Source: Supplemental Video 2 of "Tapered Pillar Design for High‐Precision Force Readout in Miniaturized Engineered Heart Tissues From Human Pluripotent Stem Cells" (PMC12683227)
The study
The authors form miniature engineered heart tissues from human iPSC-derived cells (line LUMC0020iCTRL-06; 70% cardiomyocytes, 15% cardiac fibroblasts, 15% endothelial cells) in a collagen/Matrigel gel around two flexible PDMS pillars in 96-well plates. They compare straight (90°) and tapered (75°, 80°) pillars, and tapered pillars of different stiffness (10 to 16 N/m).

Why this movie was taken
It appears to be one of the contraction-assay recordings, in which pillar displacement is tracked to calculate force and kinetics. Single transmitted-light view, no fluorescent marker: the tissue is opaque and dark, the two pillars are transparent. Assays were done on days 7, 10 and 14, spontaneously beating or electrically paced (1 or 2 Hz), on an inverted microscope at 37 °C, for 10 s at 100 frames per second. The caption gives only the video number, so pillar angle, stiffness, day and pacing are unsure. No clock or scale bar is printed.

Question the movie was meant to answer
Does the tissue contract, with what rhythm, and how do the pillars and tissue move?

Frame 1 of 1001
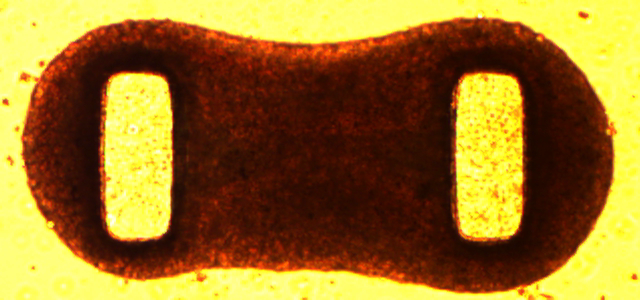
This engineered heart tissue is a compact strip of human iPSC-derived cardiomyocytes, with smaller fractions of cardiac fibroblasts and endothelial cells, anchored around two flexible PDMS pillars. In tissues like this, fibroblasts and cardiomyocytes pull on the collagen/Matrigel gel and compact it in the days after casting, and the pillars resist, holding the strip under passive tension. With each action potential, calcium enters the cardiomyocytes and triggers more release from the sarcoplasmic reticulum, sarcomeres shorten, and the pillars bend inward; they then spring back as calcium is cleared. Pillar stiffness times displacement gives force, so the recording will probe beat rhythm, force and the speed of contraction and relaxation.

Here the tissue has already remodelled into one continuous, light-blocking mass that closely encircles both pillars, with no visible tear. Its free edges curve inward between the anchors, the waist expected when cell and matrix tension pulls on a strip held at two ends. The margins transmit more light, probably because the tissue is thinner there; individual cells and sarcomeres cannot be resolved. Both pillars stand well apart, but a single frame cannot show whether the tissue is resting or partway through a beat. Their spacing here is only a provisional reference until a full cycle is seen.

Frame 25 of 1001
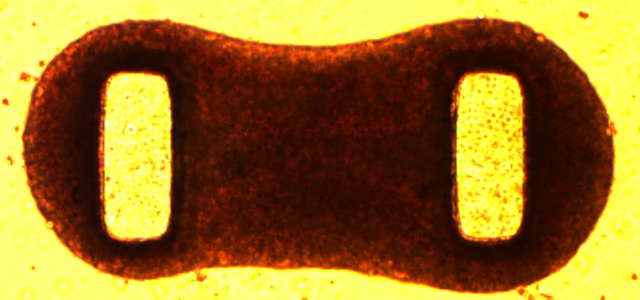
The tissue relaxes during this first quarter second, ending a contraction that was already under way when the recording began. It holds its opening shape for about 0.08 s; then both free edges of the waist draw toward the core while the two pillars move apart. By 0.24 s the waist is about 1.7% narrower and the facing sides of the pillars are about 0.5% farther apart. Each pillar moves outward by only a small amount, but they move in opposite directions, so a shift of the whole view cannot explain it.

The direction identifies the phase. Shortening cardiomyocytes pull the pillars together and thicken the strip; here the pillars spring back and the strip lengthens and thins. Calcium is therefore probably being cleared and cross-bridges are detaching, so the elastic recoil of the pillars can stretch the tissue. The change is steep, half complete by about 0.15 to 0.17 s, which fits an active twitch ending better than slow creep of the gel. The spacing in the first frame was a contracted one, and the resting reference must come from what follows. Tension from cells and compacted matrix probably keeps the waist curved as the active force falls.

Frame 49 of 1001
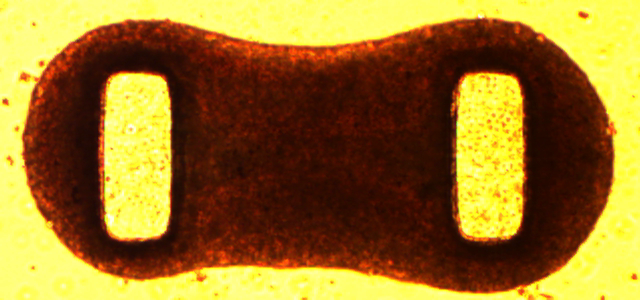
The tissue finishes relaxing and then rests. The pillars reach a steady spacing by about 0.30 s, but the waist goes on narrowing slightly, by a further 0.4%, until about 0.4 s, mostly along its lower free edge. The anchors therefore settle before the soft tissue does. The lag could come from viscous matrix that re-lengthens slowly, or from a few cardiomyocytes that relax late; edge motion cannot separate these.

After that the cardiomyocytes are probably between beats, with cytosolic calcium low and few cross-bridges cycling, while compacted matrix and steady cell tension balance the elastic pull of the pillars. This spacing is a good candidate for the resting baseline.

No new contraction starts in the first 0.48 s. The earlier contraction had begun before the recording opened, so at 2 Hz the next one should already have appeared. That argues strongly against captured 2 Hz pacing, if the stated frame rate holds. Slower pacing or a slow spontaneous rhythm remains possible.

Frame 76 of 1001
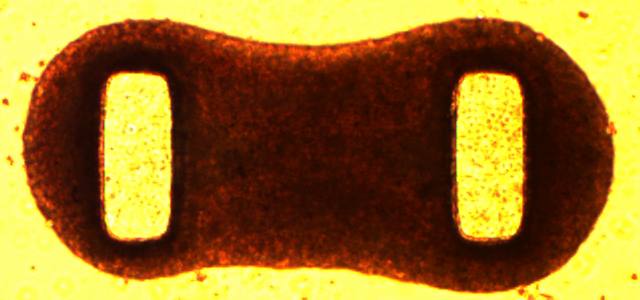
The tissue rests until about 0.70 s and then begins to contract at the very end of this interval. Between 0.48 and 0.70 s the pillars keep their spacing and the waist is almost unchanged, consistent with cardiomyocytes between beats. From about 0.71 s the free edges of the waist move outward and both pillars start inward. By 0.75 s the waist is about 0.4% thicker and the pillars about 0.1% closer, a small but clear change against the still period before it.

Edge and anchor motion begin within about 0.02 s of each other. Active muscle keeps nearly constant volume, so it thickens as it shortens, and the inward bend of the pillars shows that the tissue is already pulling on its anchors. A passive drift would be unlikely to drive the two pillars in opposite directions at the same moment. The near-simultaneous start fits excitation that spreads quickly through coupled cardiomyocytes and triggers calcium release along the strip, though the movie does not show voltage or calcium. The rest between the two contractions lasted about 0.4 s.

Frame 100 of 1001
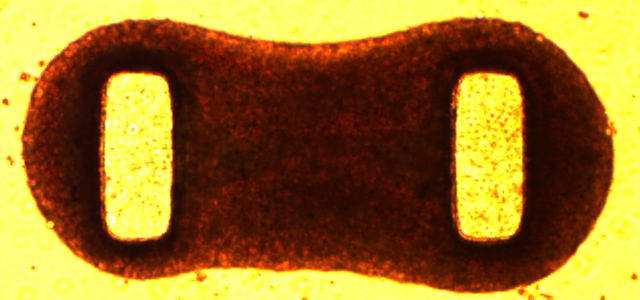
The tissue is contracting fully: the waist thickens and both pillars bend inward together. The waist makes most of its change by 0.87 s and is near its peak from about 0.9 s to the end of the interval. At the peak it is about 2.1% wider than at rest and the pillars are about 0.5% closer. Cardiomyocytes are therefore shortening against the elastic load of the anchors, probably while calcium stays raised and cross-bridges keep cycling.

The shortening is uneven. The tissue just inside one pillar slides toward the middle about three times as far as that pillar's own face, while the tissue beside the other pillar moves more nearly with its anchor. The middle of the strip thus seems to shorten more than the pillars let the whole strip shorten, stretching softer tissue next to one anchor. A difference in depth between the visible tissue and the pillar edge could exaggerate this.

The strip now has nearly the shape it had in the first frame, so that frame was contracted, not resting. The first relaxation was half complete at about 0.17 s; a matching one near 1.17 s would mean a rhythm close to 1 Hz.

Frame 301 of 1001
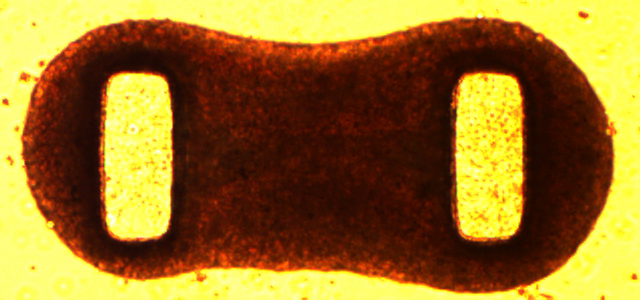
The tissue beats regularly at about 1 Hz. It relaxes through half its excursion at about 1.17 s and again at 2.17 s, and new contractions begin near 1.72 and 2.72 s, so the sequence of the first second repeats and the strip returns to the same contracted shape at 1.0, 2.0 and 3.0 s. Gap junctions probably synchronise the cardiomyocytes, whose calcium would rise and fall once per cycle.

Both pillars take part in every beat. They lean inward as the waist thickens and return outward as it narrows, closing their spacing by about 0.5% each time. Such symmetrical bending shows that the strip loads both anchors. The bend is small beside the 2% thickening of the waist; low force or stiff pillars could explain this, as could shortening used up in stretching soft tissue near an anchor. The movie alone cannot weigh these.

Between beats the pillars return to the same spacing as before, which makes that a firm resting reference. The rate matches 1 Hz pacing, though a spontaneous rhythm could look the same. Beat size shows no decline so far.

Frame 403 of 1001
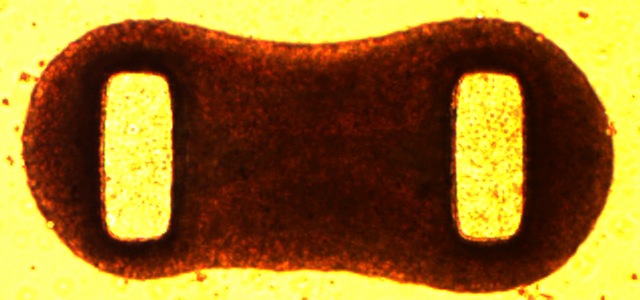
The tissue completes one more relaxation-contraction cycle at about 1 Hz, returning to nearly the same contracted shape it had a second earlier. The waist is about half narrowed by 3.17 s and close to its resting width by 3.34 s. It rests until about 3.72 s, is most of the way outward by 3.85 s, and stays thick at 4.02 s.

Both pillars recoil outward as the waist narrows and are drawn inward again as it thickens, so cardiomyocyte shortening loads both anchors on each beat. The pillars also finish first: they are nearly back by about 3.22 s, while the waist takes until about 3.30 s. As calcium is cleared and cross-bridges detach, elastic recoil of the pillars would help stretch the strip back. The later settling of the waist may then reflect viscous matrix and cells that lengthen more slowly than the pillars spring.

With no visible loss of beat size and no slow creep in tissue shape, calcium cycling and tissue attachment appear stable so far. Pacing remains likely but unproven.

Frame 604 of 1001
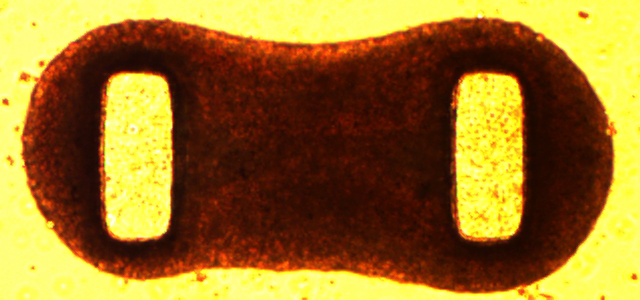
The tissue keeps beating at about 1 Hz with no sign of fatigue: after two further cycles, at 6.03 s, it returns to nearly the same contracted shape as at 4.02 s. In the latest cycle, the waist is thick at 5.04 s, almost half narrowed by 5.16 s and mostly relaxed by 5.29 s. It rests through 5.66 s, is thickening again by 5.78 s and reaches its contracted shape by about 5.91 s.

Onset falls at almost the same point in each second, so the period stays within about 1% of 1 s. This strengthens the case for 1 Hz pacing, although a steady spontaneous pacemaker remains possible. The pillars hold their resting spacing for roughly 0.5 s per cycle, which suggests the cardiomyocytes clear enough calcium to relax fully before the next beat.

Both pillars move inward with each contraction and come back to the same resting places, without lasting displacement. Tissue grip and passive tension therefore appear stable, but absolute force cannot be read without scale or stiffness.

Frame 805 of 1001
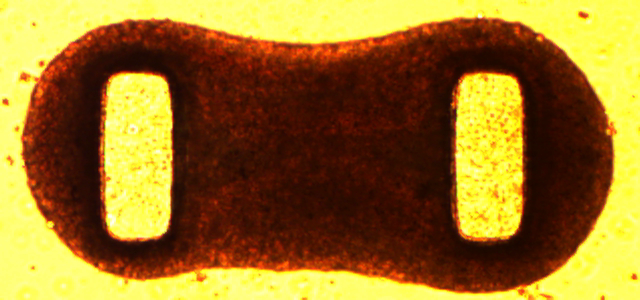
The tissue is still in a steady rhythm of about one beat per second, and two cycles later, at 8.04 s, it has nearly the same contracted shape as at 6.03 s. In the latest cycle the waist is thick at 7.05 s, almost half narrowed by 7.17 s and mostly relaxed by 7.30 s. It stays relaxed through 7.67 s, is thickening again by 7.79 s and reaches its contracted shape by 7.92 s.

Each second has held one beat, and the seven cycles since the first onset average 1.00 s, with successive beats differing by less than 0.01 s. Such regularity favours 1 Hz pacing with reliable capture, without excluding a stable intrinsic pacemaker.

The waist stays thickened for slightly over half of each cycle, and the pillars stay bent for about half. In iPSC-derived cardiomyocytes, immature calcium handling can prolong contraction, but edge motion alone cannot identify that cause here. Both pillars bend inward by the same small amount as before, and the unchanged contracted and relaxed shapes show no fatigue, slippage or build-up of resting tension.

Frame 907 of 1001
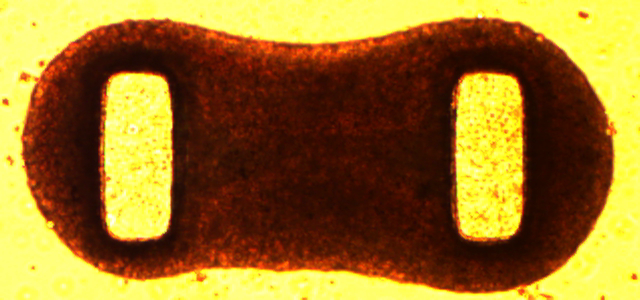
The tissue completes one more beat-to-beat cycle without decline, and at 9.06 s its contracted shape matches that at 8.04 s. The waist has lost about two thirds of its thickening by 8.21 s and is fully narrow by 8.55 s. It is little changed at 8.72 s, when the next beat is only just starting, is thick again by 8.89 s and holds there at the end. Both pillars spring outward during the relaxation and bend inward again as the strip thickens.

The resting phase lasts close to 0.5 s. The strip spends little time between its two shapes and holds the contracted one for at least 0.15 s. That plateau probably reflects sustained calcium and cross-bridge force across well-coupled cardiomyocytes, although edge motion cannot show calcium directly. The pillars hold their peak bend more briefly than the waist holds its thickness, so pulling force may begin to fall before the tissue visibly changes shape.

Repeatable beat size and resting shape suggest stable excitation and anchorage. The timing still fits 1 Hz pacing, unproven here.

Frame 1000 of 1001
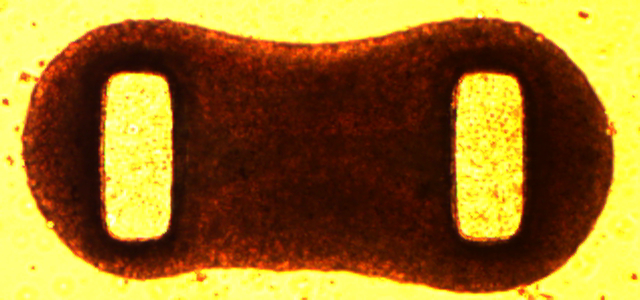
The tissue ends the recording as it has run throughout, with one more relaxation and contraction of unchanged size. The waist has lost about three quarters of its thickening by 9.22 s as the cardiomyocytes relax, rests until about 9.72 s, and is most of the way back to its contracted width by 9.84 s. It holds that shape at 9.99 s, closely matching 9.06 s. Both pillars recoil outward, then bend inward again.

Nine cycles from the first onset average 1.00 s, so excitation is reliable and each beat ends in visible relaxation. That favours 1 Hz pacing, though a steady intrinsic rhythm remains possible.

The pillars come only about 0.5% closer at each beat. Low force or stiff pillars could explain this, and so could a tissue that grips low on a pillar, where the lever is short, or one that spends shortening on stretching soft regions near an anchor. Without height, stiffness or scale, the movie establishes rhythm, bending of both pillars and stable anchorage over 10 s, but not force.

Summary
This engineered heart tissue is a strip anchored around two elastic pillars, in which cardiomyocytes shorten together and pull on both anchors. Cells and compacted collagen/Matrigel probably hold a steady passive tension. With each action potential, calcium would add cross-bridge force; as it is cleared, pillar recoil helps re-lengthen the strip.

The recording opens in a contraction, which ends by about 0.3 s. The first full beat starts near 0.72 s: the waist thickens by about 2.1%, most of it within 0.15 s, and both pillars bend inward, bringing them about 0.5% closer. The waist stays thick until about 1.1 s and is narrow again by about 1.3 s. Every second holds one beat. Nine complete beats follow the opening one, and another is under way at 9.99 s. Beat size varies by only a few percent and the resting width and pillar spacing stay constant, so there is no visible fatigue, slippage or rise in resting tension.

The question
The movie answers most of it. The tissue contracts at one beat per 1.00 s, with successive beats differing by less than 0.01 s. Frame 76 lies in the first part of a beat, while frames 1, 301, 805 and 1000 share the contracted shape. Both pillars lean inward as the waist thickens and spring back as it narrows, which identifies the thick phase as contraction. Pacing at 1 Hz is very likely: five other recordings from the same study keep the same period, which separate spontaneous tissues would hardly share. No stimulus is visible, so it is not proven.

Pillar movement is small but clear and nearly symmetrical. Force, pillar angle and stiffness cannot be determined.

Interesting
1. The waist thickens about four times as much, in percent, as the pillars approach each other. Part of the reason is visible: the middle of the strip shortens by about 2 to 3%, and the tissue just inside one pillar slides inward about three times as far as the pillar's own face, so soft tissue beside that anchor seems to be stretched on every beat. The uneven motion is well supported. Its cause is open: fewer or weaker cardiomyocytes near that anchor, softer matrix, or visible tissue lying at a different height from the pillar edge. Side-view imaging with staining for cardiomyocytes and matrix at both anchors would separate these.

2. The pillars relax ahead of the waist. The waist stays above 90% of its excursion for about 0.24 s, the pillars for about 0.18 s, and the pillars return to rest about 0.08 s sooner. Viscous matrix could delay the shape, or some regions could relax late. I am fairly sure of the lag, unsure of the cause. Calcium imaging together with regional strain mapping, with isoprenaline to speed reuptake, would test it.

3. The outer end behind one pillar spreads slightly outward during contraction along part of its margin, although the pillar there bends inward; the opposite end moves inward with its pillar. The tissue around the first pillar may thicken, or the strip may shift vertically along a tapered pillar. The movement repeats on every beat, but its cause is uncertain, because motion along the viewing axis could look similar. High-speed side views or tracked beads at several depths would decide.

